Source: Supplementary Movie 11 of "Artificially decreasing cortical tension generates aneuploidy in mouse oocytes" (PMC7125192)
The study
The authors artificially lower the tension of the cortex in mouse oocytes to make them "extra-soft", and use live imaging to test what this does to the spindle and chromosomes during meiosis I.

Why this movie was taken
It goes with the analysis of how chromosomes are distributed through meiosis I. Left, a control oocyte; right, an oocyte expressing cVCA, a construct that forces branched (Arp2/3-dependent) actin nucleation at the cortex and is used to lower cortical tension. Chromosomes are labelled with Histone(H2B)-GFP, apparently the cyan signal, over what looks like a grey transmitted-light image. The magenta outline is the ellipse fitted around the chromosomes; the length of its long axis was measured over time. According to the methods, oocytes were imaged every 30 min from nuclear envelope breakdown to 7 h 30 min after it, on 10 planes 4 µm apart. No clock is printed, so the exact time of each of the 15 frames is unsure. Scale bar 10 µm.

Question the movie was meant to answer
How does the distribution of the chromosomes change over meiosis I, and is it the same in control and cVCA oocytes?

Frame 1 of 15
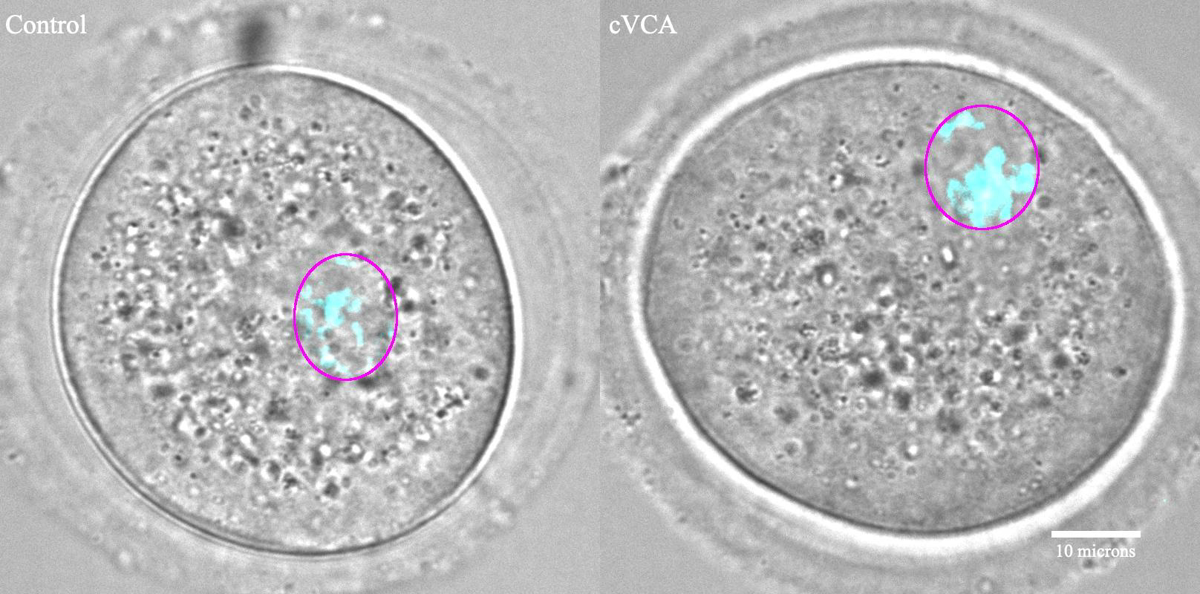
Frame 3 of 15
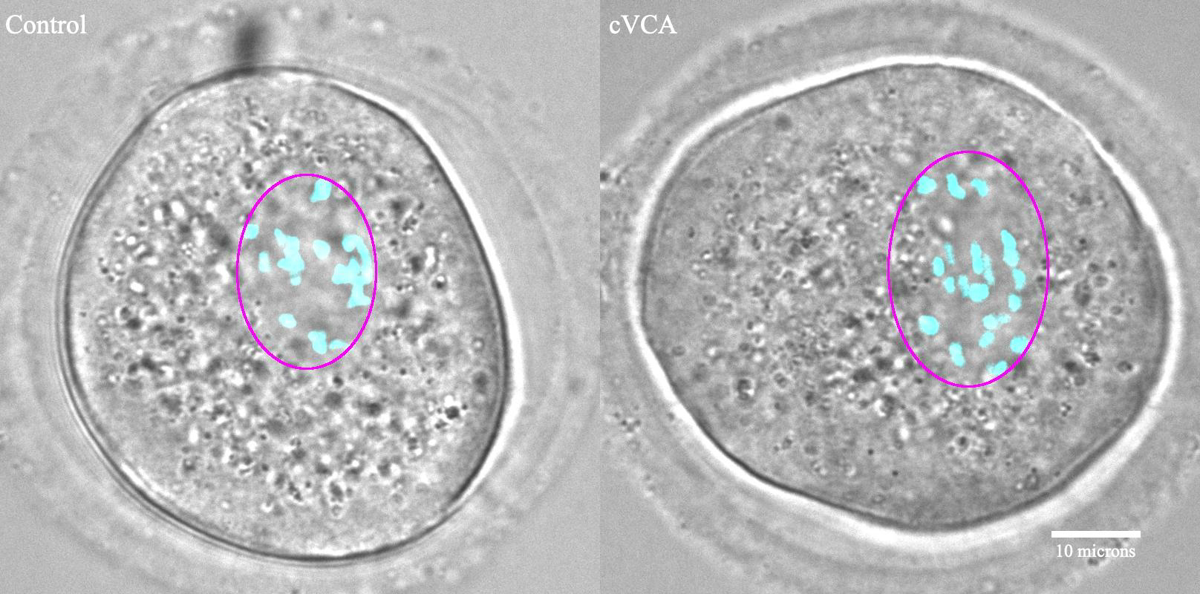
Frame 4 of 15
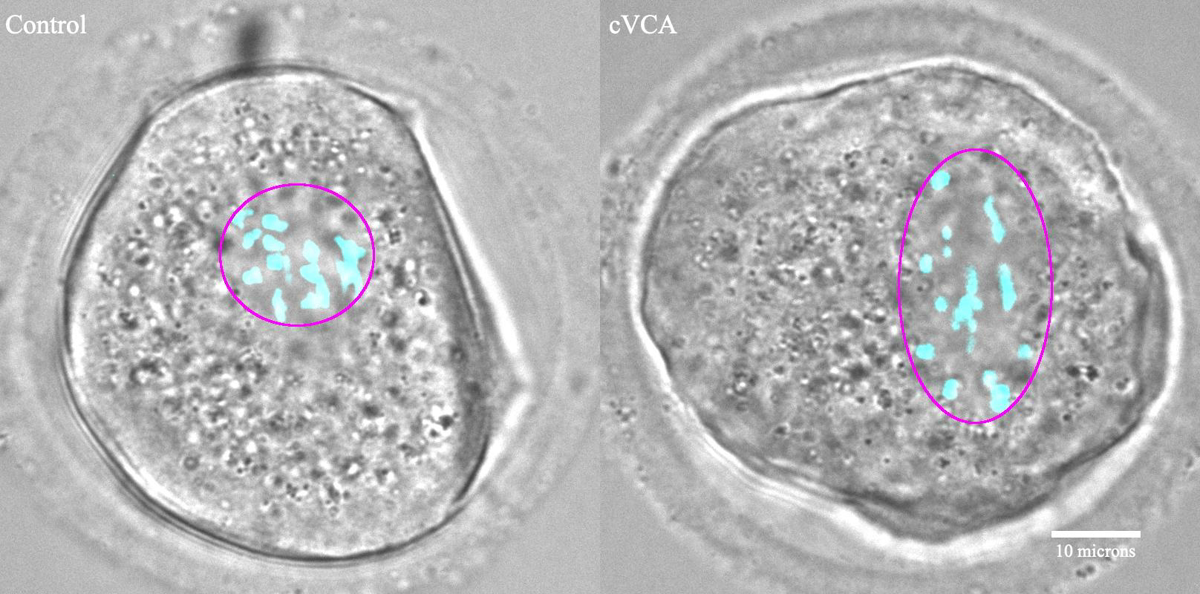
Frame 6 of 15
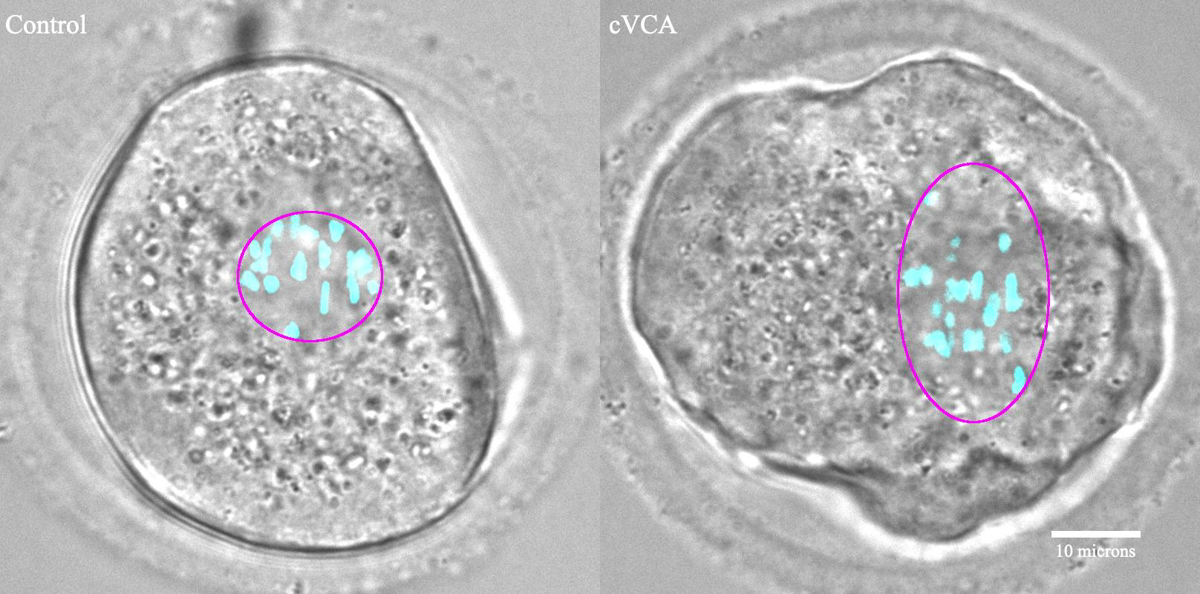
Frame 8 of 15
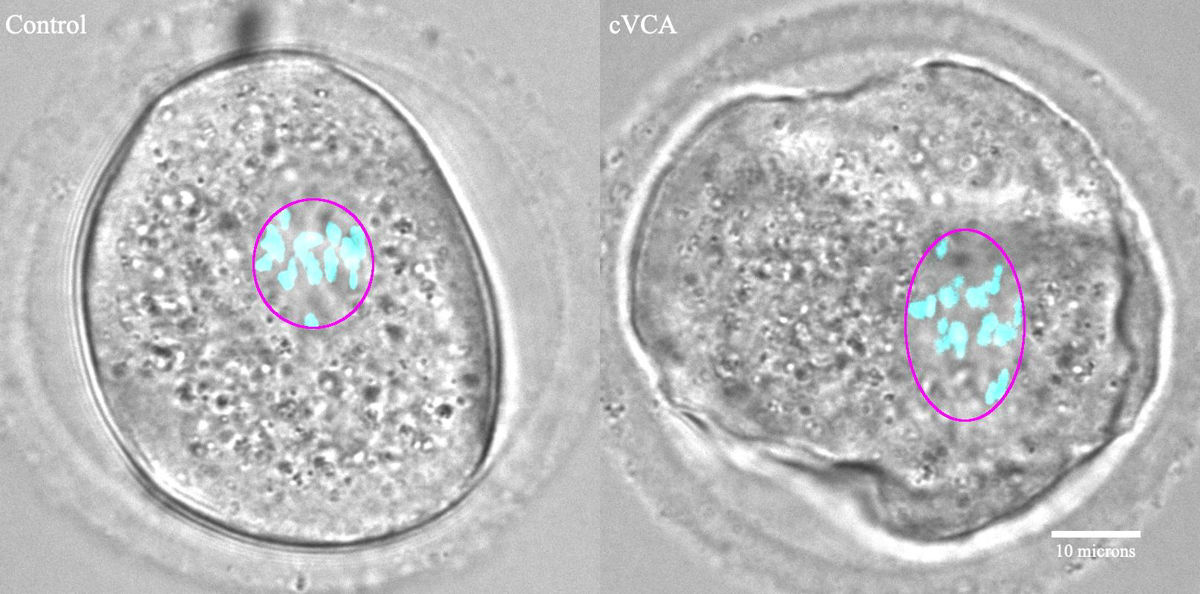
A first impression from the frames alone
CVCA dispersal is one-sided: the inner end runs inward while the cortical end lags, then the inner end holds while the other end is reeled in. Seen: the ellipse edge facing the cell interior advances about 20 µm inward over frames 1-4. The edge that began beside the cortex moves only about 5 µm and then stalls. The elongation axis is therefore the same as the inward-travel axis. Over frames 4-8 the relation reverses: the innermost chromosomes stay within roughly 2 µm, a rod-like straggler sits at nearly the same place in frames 5-8, and shortening comes almost wholly from the former cortical end. The inner end releases by about 4-5 µm only at frame 9. Notes 2 and 4 describe directional spread and unequal ends but do not connect them to transport. Inference: the group may be stretched because its chromosomes are carried inward at different speeds, with some held near the soft, actin-rich cortex, or the inner end may later be anchored at a spindle pole. Dispersal would then be a transport or anchoring defect rather than symmetric spindle overgrowth.

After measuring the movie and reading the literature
One-sided chromosome spread is mostly drift plus stretch
In one soft mouse egg the chromosomes seem to spread from one end, but the whole group is also moving inward and, measured from its own centre, lengthens about equally at both ends; the one normal egg beside it gives a weaker version of the same pattern.

Soon after its nuclear envelope breaks down, a mouse oocyte lets its chromosomes spread over a round, immature spindle before gathering them at the equator. The first reader noticed that in one soft cVCA oocyte this spread looked one-sided, and suggested that chromosomes were carried inward at different speeds, held near the soft cortex, or anchored at a pole.

The decisive tests, 3D tracking, a spindle marker and more oocytes with known starting positions, cannot be run on this movie. Everything here rests on one cVCA and one control oocyte.

The positions are largely as described. In frames 1-4 the inner end moves 21 um into the cell and the cortical-side end 6.5 um. In frames 4-8 the inner end stays within about 3 um while the other end comes in by 8 um.

But the group's centre itself moves 14 um, and the surrounding cytoplasm does not. About that centre the ends move out by 7.5 and 7.1 um, and by frame 9 return by 7.2 and 6.8 um, which survives removal of any one blob. Test patterns with a few chromosomes held back, or a few leading, give 13 against 1 um instead. The same test cannot separate drift plus stretch from chromosomes moving inward at graded speeds, so that half of the reader's idea is neither supported nor excluded. The control behaves similarly at most settings, yet its result depends on one blob and reverses at the trailing end with a strict threshold.

The shortening in frames 4-8 is truly unequal about the centre, 6.3 against 2.8 um. However, the bulk contracts from both sides in frames 4-5, while the drawn outline keeps its length and overshoots the chromosomes. Single stragglers then set each end; one could sit at a pole. In Movie 8, with labelled spindles, one cVCA chromosome lies well towards one pole, though that movie starts too late to test early travel.

The best account is an off-centre group that moves inward while spreading, then late gathering of a few chromosomes. The paper plots lengthening and delayed shortening in 20 control and 27 cVCA oocytes, without direction or travel. Centring in mouse meiosis I is published for oil droplets, and the round-spindle-to-belt sequence is established. What remains is one oocyte spreading to 26 um, against at most 20 um in Movie 8: a hint, not evidence, that starting near the cortex widens the spread.

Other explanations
1. Transport really stretches the group, by graded speeds or cortical tethering (about 15%). For: stretch and travel axes agree within about 12 deg; large spread; not separable kinematically. Against: holding back only a few chromosomes does not fit; the trailing end itself moves 6.5 um away from the cortex; control similar but fragile. The paper finds unchanged F-actin at BD+6h30 and no cytochalasin D rescue, drug added at BD+5h, too late to settle this stage.
2. Projection or tilt, blob identity swaps between sparse frames, outline fitting as the main cause (about 15%). For: 10 planes 4 um apart, outline overshoots cyan by 2.2-3.9 um at both ends in frames 5-7, control axis swings 71 to 21 deg.
3. Whole-oocyte rotation or drift (about 5%). Against: shifts of at most about 1.1 um per axis per interval and rotation within 1.3 deg while the centroid moves 14 um; the test under-reads rotation by about half and sees only the image plane.
4. Not exclusive of the above: one straggler anchored at a pole in frames 5-8 (about 30%). For: constant depth. Against a whole anchored end: it is one blob and the 90th percentile moves in by 4.2 um in frames 4-5.

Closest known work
Nearest: PMC7054987 (opened, passages): same group; an actin-dependent centring mechanism persists in mouse meiosis I, shown with oil droplets (0.024 um/min in meiosis I, 0.10 in prophase I). Same: large off-centre objects move to the centre. Differs: droplets, not chromosomes; no soft cortex; no dispersal. Left as new: in 1 cVCA oocyte the chromosome group moves inward 14.1 um in 3 intervals while spreading (about 0.16 um/min if frames are 30 min apart), with matching axes.
PMC7125192 (source, opened): same lengthening and slow shortening in a population; ends and travel not separated.
PMC12457643 (opened, passages): normal mouse sequence of spherical spindle, prometaphase belt, elongation, alignment; Kif11 dosage, no cVCA.
PMC10014578 (opened, passages): actin clusters chromosomes in human and pig oocytes; says mouse oocytes form no such cluster.
PMC13258745, PMC9101661 (search abstracts only): polar chromosomes join the mitotic spindle less efficiently or align late.

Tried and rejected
A few chromosomes held back, or a few leading: rejected for frames 1-4 by synthetic cases. Graded speeds: could not be rejected. In-plane drift and rotation: unlikely, with the limits above. cVCA specificity: not shown, since the control is similar at most settings, but that control result depends on one blob. Drawn outline as end marker: rejected, up to 3.9 um beyond any cyan in frame 5. Full bivalent tracking: not attempted, blobs merge and frames are sparse. Movie 8 cVCA spindle segmentation failed in frames 7-8; chromosome extents re-measured without it. Its scale (about 6.6 px/um) was read from the displayed bar, since automatic detection failed.

